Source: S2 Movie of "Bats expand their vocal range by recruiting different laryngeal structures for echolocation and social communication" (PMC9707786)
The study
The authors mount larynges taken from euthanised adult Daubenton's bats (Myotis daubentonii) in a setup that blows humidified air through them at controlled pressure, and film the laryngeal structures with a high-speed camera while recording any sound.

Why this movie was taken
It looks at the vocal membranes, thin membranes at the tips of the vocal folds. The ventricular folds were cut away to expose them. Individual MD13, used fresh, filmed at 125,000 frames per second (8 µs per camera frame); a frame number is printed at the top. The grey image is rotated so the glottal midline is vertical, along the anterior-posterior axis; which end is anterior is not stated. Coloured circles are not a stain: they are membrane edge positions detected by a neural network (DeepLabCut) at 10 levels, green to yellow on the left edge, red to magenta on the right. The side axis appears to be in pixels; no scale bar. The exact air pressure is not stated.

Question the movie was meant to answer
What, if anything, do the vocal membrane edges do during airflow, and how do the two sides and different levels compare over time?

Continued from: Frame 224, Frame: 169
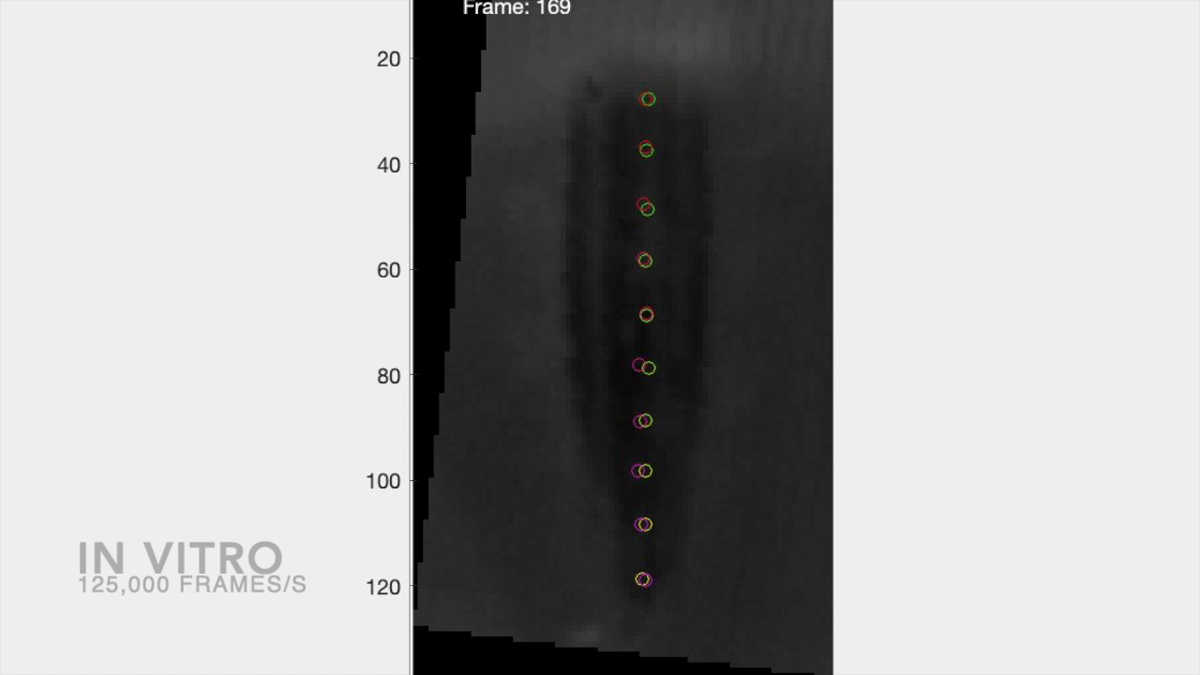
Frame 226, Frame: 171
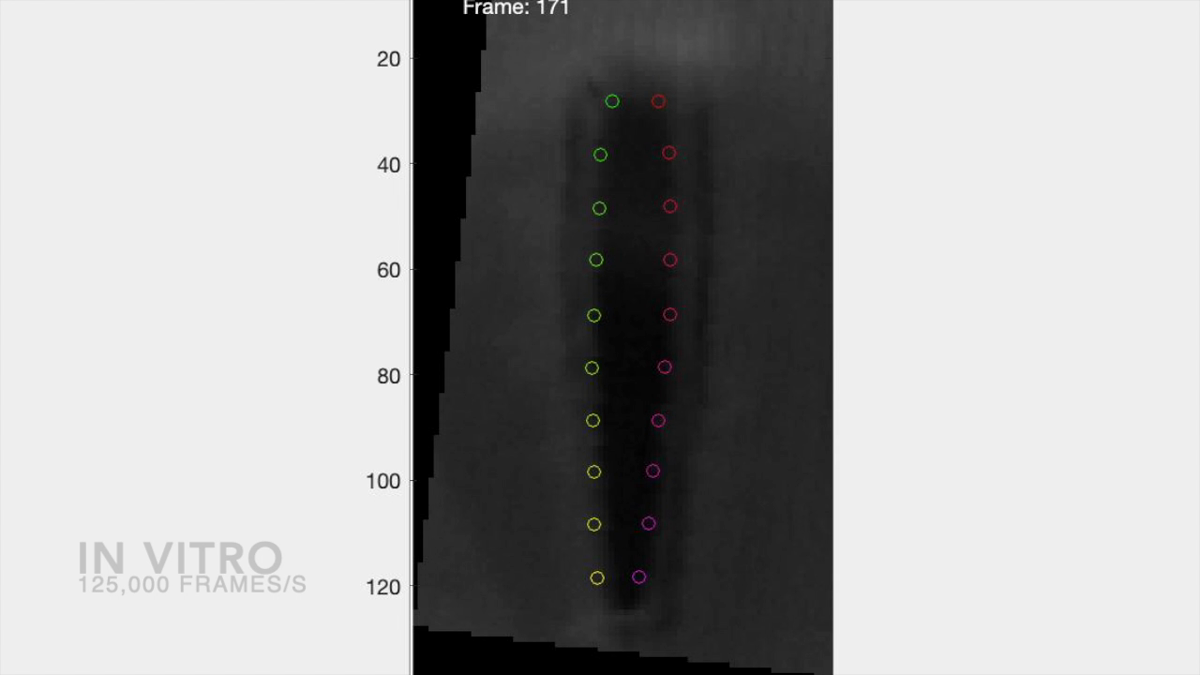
The vocal membranes begin another cycle, going from closure at Frame 169 to wide open at 171 in 16 µs, and repeating the order seen at 164 to 166. In the first 8 µs the left edge makes about two-thirds of its outward travel at mid-length, while the right hardly moves; toward one end the right edge even drifts left, following its partner across the midline. The right then swings out in the second 8 µs, so the left lead recurs in successive cycles.

At mid-length the left edge covered over four-fifths in the first step last time. This opening is thus caught slightly earlier, as expected if the cycle slightly exceeds five frames. Mid-length again parts first and the opposite end lags, probably because tension or attachment differs along the membrane.

At 170 a dark band lies just outside the tracked right edge, so shadow or tracking error could exaggerate the right side's delay.

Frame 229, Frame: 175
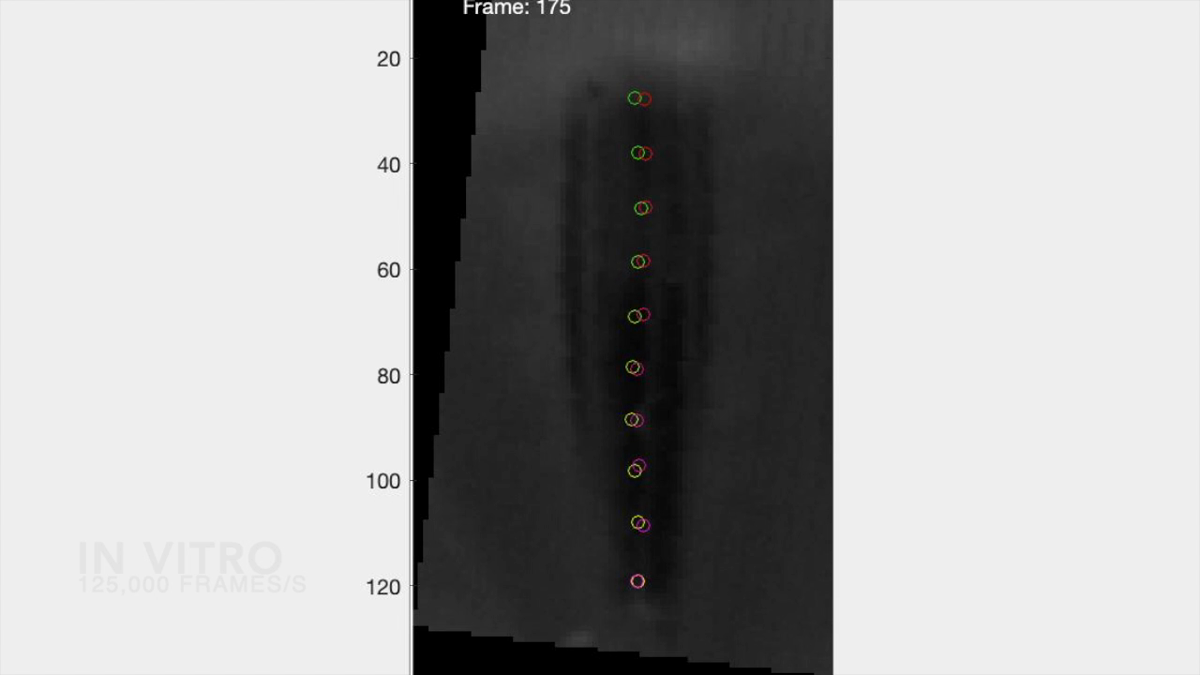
The vocal membranes go through another closing, and the left edge leads for another cycle. By Frame 172 the left edge is already recoiling along its whole length while the right still swings outward, most strongly toward the later-opening end. The gap there widens by about a fifth as mid-length narrows by about a tenth. By 173 the left has done most of the closing and the right has barely turned back; its main return comes after that. The gap is then nearly even along the length, about half its mid-length maximum. A recurring lag like this suggests stable differences in tension, mass or attachment between sides, not random flutter.

The closure itself probably falls at 174, which the movie skips. At 175 the tracked edges almost coincide, but the image still shows a narrow dark slit there, much like that at 170, five frames earlier. The left edge has therefore probably begun to part and the tracker missed it, so 175 is early opening, not closure, and the rhythm need not have slipped.

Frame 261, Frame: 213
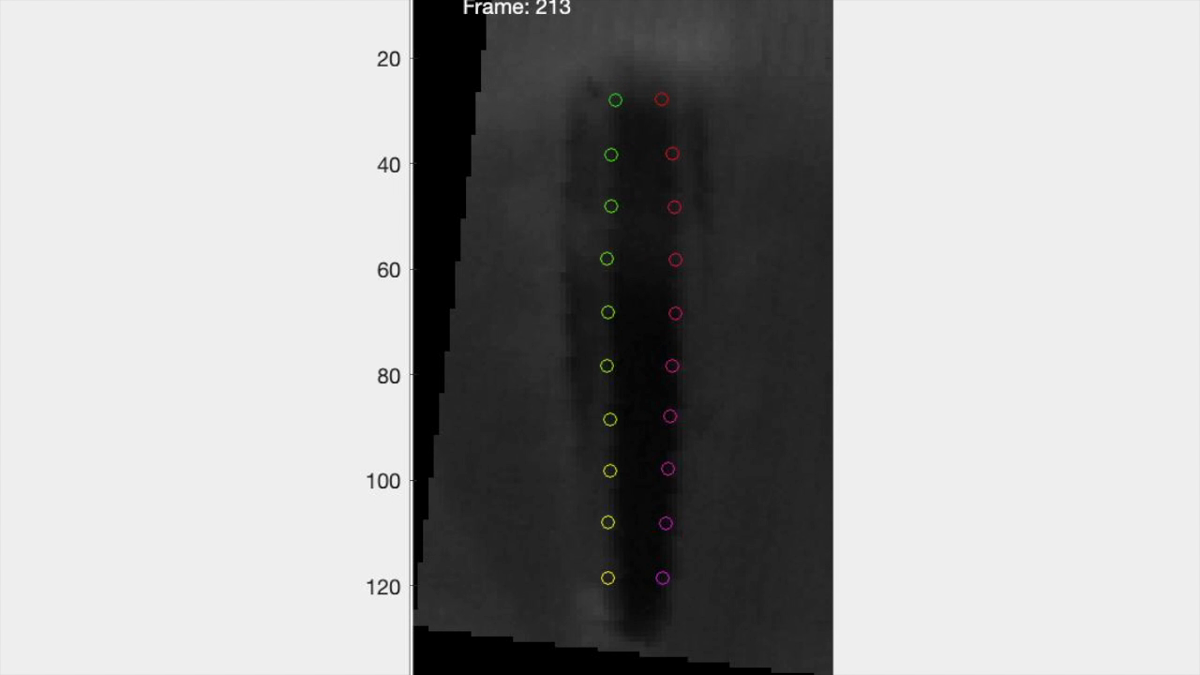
The vocal membranes keep their rhythm and close fully or nearly so again at Frame 200, where the tracked edges coincide at every level. Seven cycles between the closures at 164 and 200 would give about 41 µs each, near 24 kHz.

These views come from different cycles, but that rhythm orders them by phase: 181 and 207 in opening or near its peak, then 213, 188 and 194 in closing. Mid-length is widest around 207, while the later-opening end is still narrow at 181 and widest around 213. By 194 mid-length has nearly shut, but that end keeps a clear gap.

In opening, the right edge carries most of that end's delay; in closing, the left does. This fits a lengthwise delay within each membrane added to the left lead, probably from uneven tension, mass or attachment. The delayed end would prolong airflow slightly before closure.

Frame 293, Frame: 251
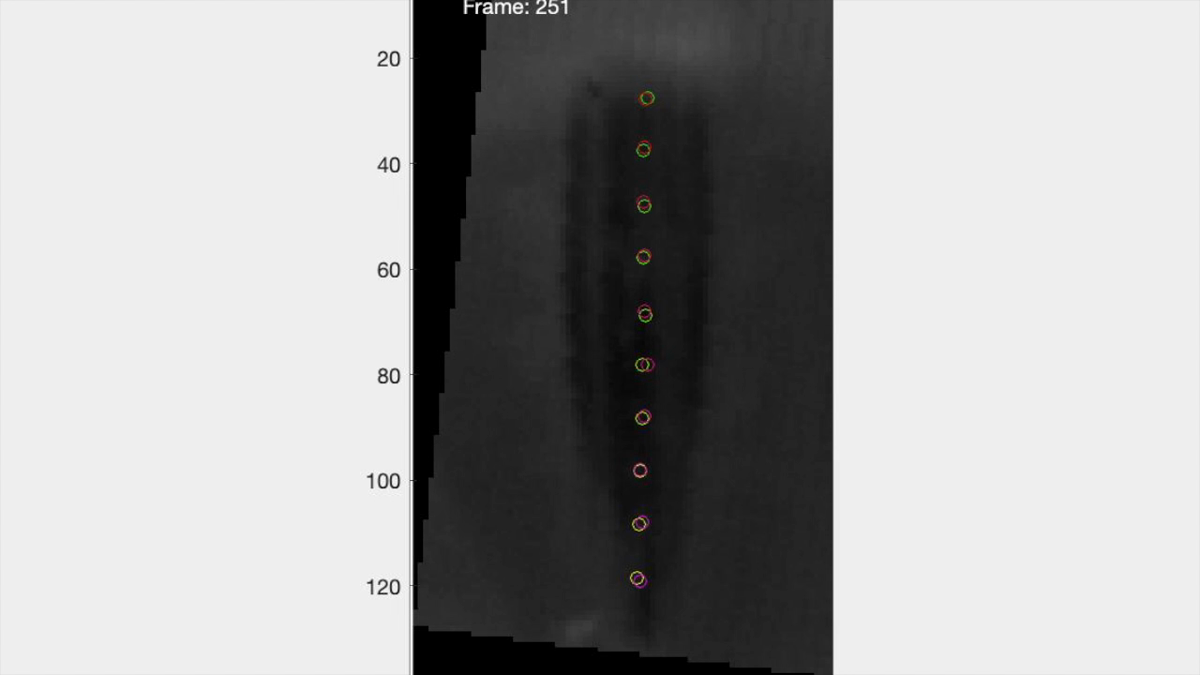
The vocal membranes hold the same cycle, meeting again along nearly their whole length at Frame 251. Counting 29 cycles since the closure at 103 gives about 41 µs each, or 24.5 kHz, with no visible loss of swing. That is ultrasonic, but a little below the 30 to 90 kHz reported for the fundamental of this species' echolocation calls [PMC11057132]. No muscle is tensing the membranes here, which could keep the frequency low, and the movie alone does not show what sound results.

Ordered by phase, these views repeat the left lead. At 232 the left edge is farthest out while the right, at the later-opening end, has hardly left the closed line; at 238 the right peaks as the left returns. By 245 the left is almost home but the right is not, so the right finishes closure.

At 226 the tracked edges coincide slightly left of the 251 line, with a dark band outside the right edge, as at 170 and 175. All three should fall just after closure, so the tracker probably misses a small early gap there.

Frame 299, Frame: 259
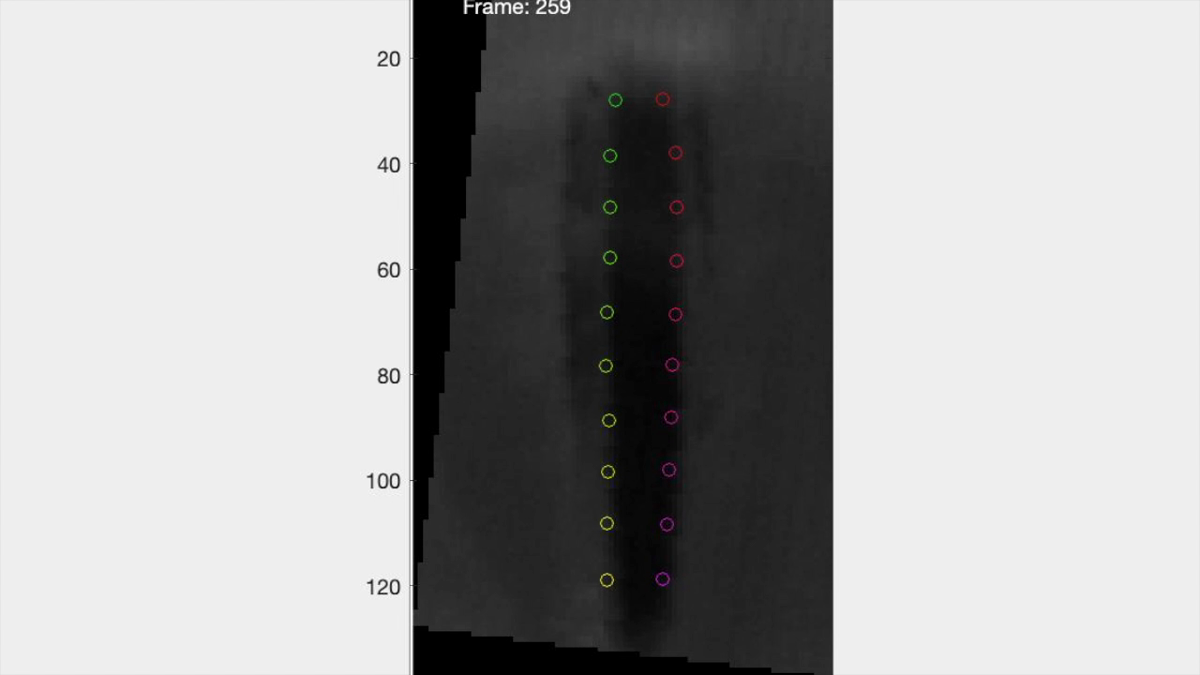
The vocal membranes complete another cycle, and the lengthwise delay now appears as closure sweeping from one end. After the closure at Frame 251 they are wide open by 253. At 254 the left edge is returning while the right still swings outward, and the two then converge. By 256 the earlier-closing end has met, but a gap remains from about mid-length to the later-opening end. Full closure would fall between frames, as a period slightly over five frames predicts.

At 257 the left edge has already swung out while the right still moves inward. A dark band again lies outside the tracked right edge, so its overshoot may be tracking error. Frame 259 nearly matches 254, showing a stable pattern, probably set by fixed differences in tension, mass or attachment.

I called opening and closing equally fast; here opening takes about two frames and closing about three, so pressure-driven parting may be slightly quicker than recoil.

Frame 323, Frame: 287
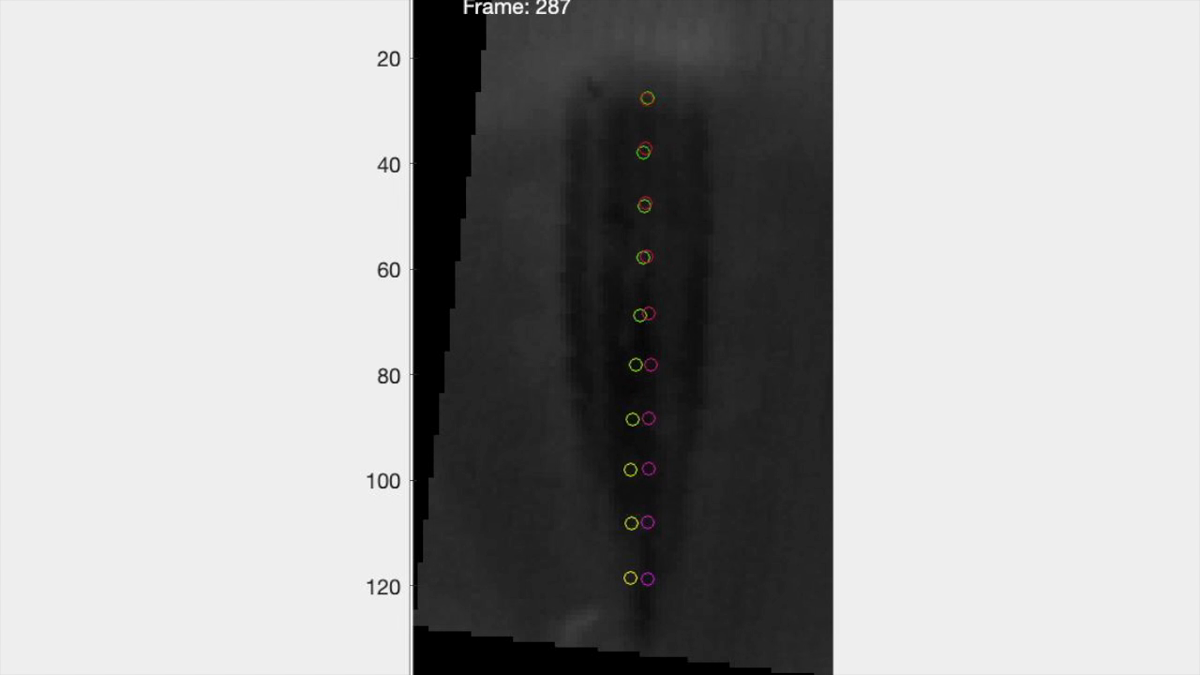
The vocal membranes keep cycling, and the timing of these views shows one opening phase in slow motion. Frames 263 to 283 fall five frames apart, slightly less than one cycle, so each catches the opening a little earlier, by perhaps 4 µs in total. The mid-length gap shrinks by about a quarter from 263 to 283, but this is not fading vibration: the left edge stays almost fully out throughout, while the right is caught progressively nearer its closed position. Read in reverse, the last part of opening is mostly the right edge catching up, which supports the left lead. Toward the last-closing end a dark band again lies outside the tracked right edge, so its lag there may be exaggerated.

At Frame 287 the edges have met from one end to near mid-length, leaving a slit beyond. As at 256, this resembles closure sweeping lengthwise, probably because tension or attachment varies along the membrane. A 287 closure would again give roughly 41 µs per cycle.

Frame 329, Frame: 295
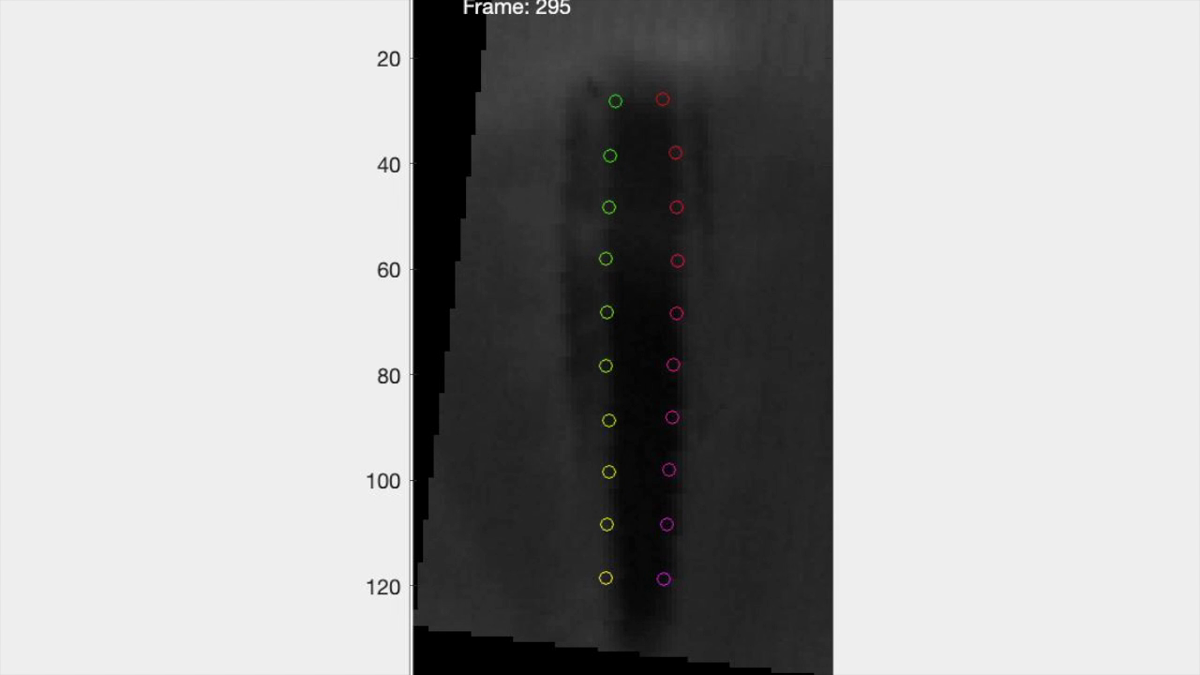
The vocal membranes complete another cycle, and closure along the whole length, if it occurs, is brief. At Frame 292 the membranes have met at the earlier-closing end but leave a slit toward the other; 8 µs later they have parted at every tracked level. Any full closure between those views therefore lasted less than a fifth of the 41 µs cycle.

Opening is the faster stroke. Mid-length regains over half its maximum gap by 293, whereas closing takes about three frames from 289, starting slowly because the left edge turns inward by 290 while the right still swings out. Pressure built up behind the meeting membranes probably bursts them apart, whereas recoil is spread out by the left lead.

At 293 the tracked right edge again moves left with its partner toward the last-closing end, with a dark band outside it. A paler strip separates that band from the gap, and a matching band appears beside the left edge as that one returns at 291, so it is probably a shaded recess beside the membrane rather than open airway. Frame 295 closely matches 290, so the lag pattern remains stable.

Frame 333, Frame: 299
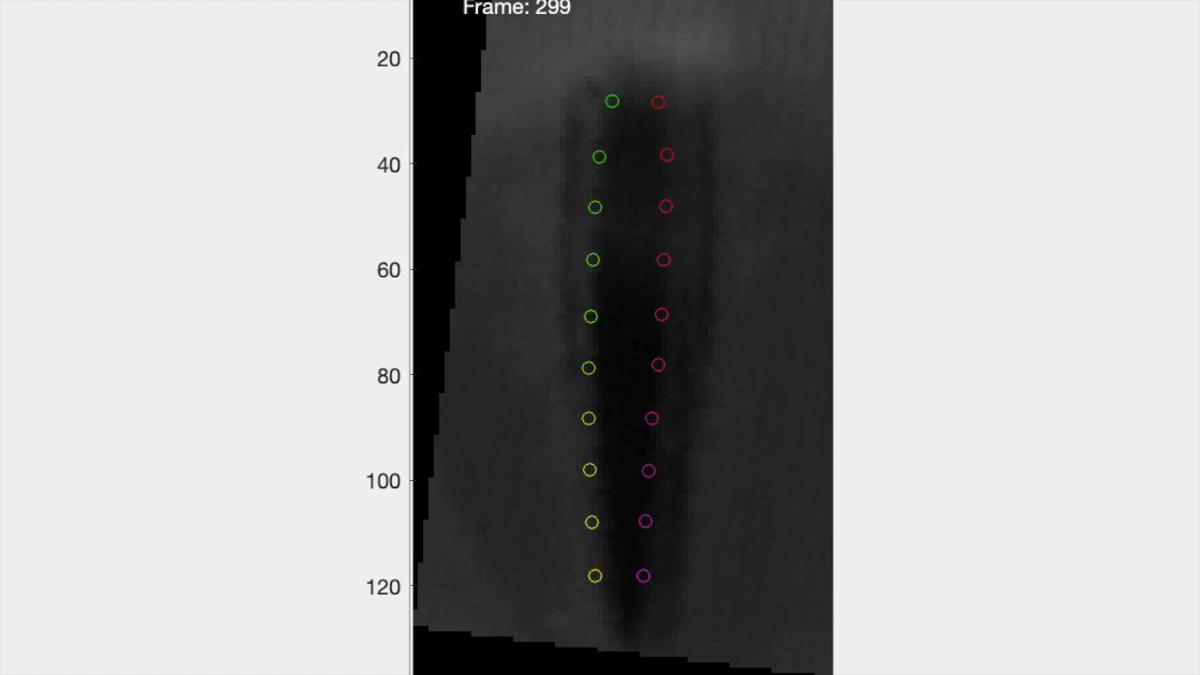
The vocal membranes complete another closing and reopening, and the same glottal width takes two different shapes depending on phase. Mid-length is about equally wide at Frames 295 and 299. At 295, in closing, the gap is fairly even along the length; at 299, in opening, both edges lie farther left and the gap tapers toward the later-opening end. This is what the left lead and lengthwise delay would produce together, probably from uneven tension, mass or attachment.

The earlier-closing end has met by 297, leaving a slit from mid-length onward. By 298 mid-length is parting, while the far end narrows further. Contact may thus pass along the length instead of sealing every level at once, so whole-length closure is not certain in every cycle.

That end's narrowing at 298 is uncertain, because the tracked right edge follows the left and falls inside the dark slit instead of at its border. The mid-length gap more than doubles in the next 8 µs, again outpacing closure and consistent with pressure-driven parting.

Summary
Air blown through an excised larynx sets the paired vocal membranes vibrating, and the movie catches the vibration building up. No nerve or muscle is working, so airflow is the likely energy source, with tissue elasticity providing the return. The movie spans about 2.4 ms. At the start the edges swing only about a fifth of the mid-length gap and never meet. Over roughly 100 frames (0.8 ms) the swing grows about sixfold, mostly because each closing goes deeper, until the membranes meet or nearly so at Frame 103. Mid-length is then steady. The moving length also spreads: one end joins from about Frame 27, the other from about 81, and by about 147 the airway opens beyond the tracked levels. One cycle takes about five frames throughout, slowing slightly from about 25.3 to 24.3 kHz. Once contact is established, the membranes part in about two frames (164 to 166) and close in about three (166 to 169). The left edge usually moves first, and one end opens and shuts after mid-length. Pressure building below the membranes probably drives the parting. Repeated gating of airflow excites sound in other larynges [PMC4674827], but these frames show no sound.

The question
The vocal membrane edges do vibrate, at about 24 to 25 kHz, a little below the 30 to 90 kHz reported for the fundamental of this species' calls [PMC11057132]; the movie answers that part clearly. The two sides and the levels share this rhythm but are not exactly in step. The left leads at mid-length by under a tenth of a cycle early on and by nearly a fifth at the end, and one end lags mid-length (254 to 256, 287). These delays are answered only partly, because there are about five views per cycle, every sixth camera frame is missing, the tracking is doubtful just after closure, and vertical motion is not seen. Full closure in every cycle, what started the build-up, and the sound itself are not shown.

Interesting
1. The vibration grows and then levels off at mid-length once the membranes meet, as in a voice onset [PMC4811624]. I am confident of the growth. That contact limits it is a guess, and a rising air pressure could also produce it. Filming from before airflow starts, with pressure recorded, would separate these.

2. The frequency falls by about 4% as the swing and the vibrating length grow. A longer vibrating segment could lower it; contact or changing pressure could too. I am fairly sure of the fall, not of its cause. Holding pressure constant and measuring stiffness along the membrane would test this.

3. The left lead recurs and seems to lengthen, and late closures sweep toward one end, usually leaving a slit in the views after 251. This could blunt the cut-off of airflow and weaken harmonics. Confidence is moderate that the pattern is real and low for its cause: unequal tension or mass, dissection, camera angle or tracking. Faster filming from two angles with synchronised sound, and altering tension on one side, would test it.

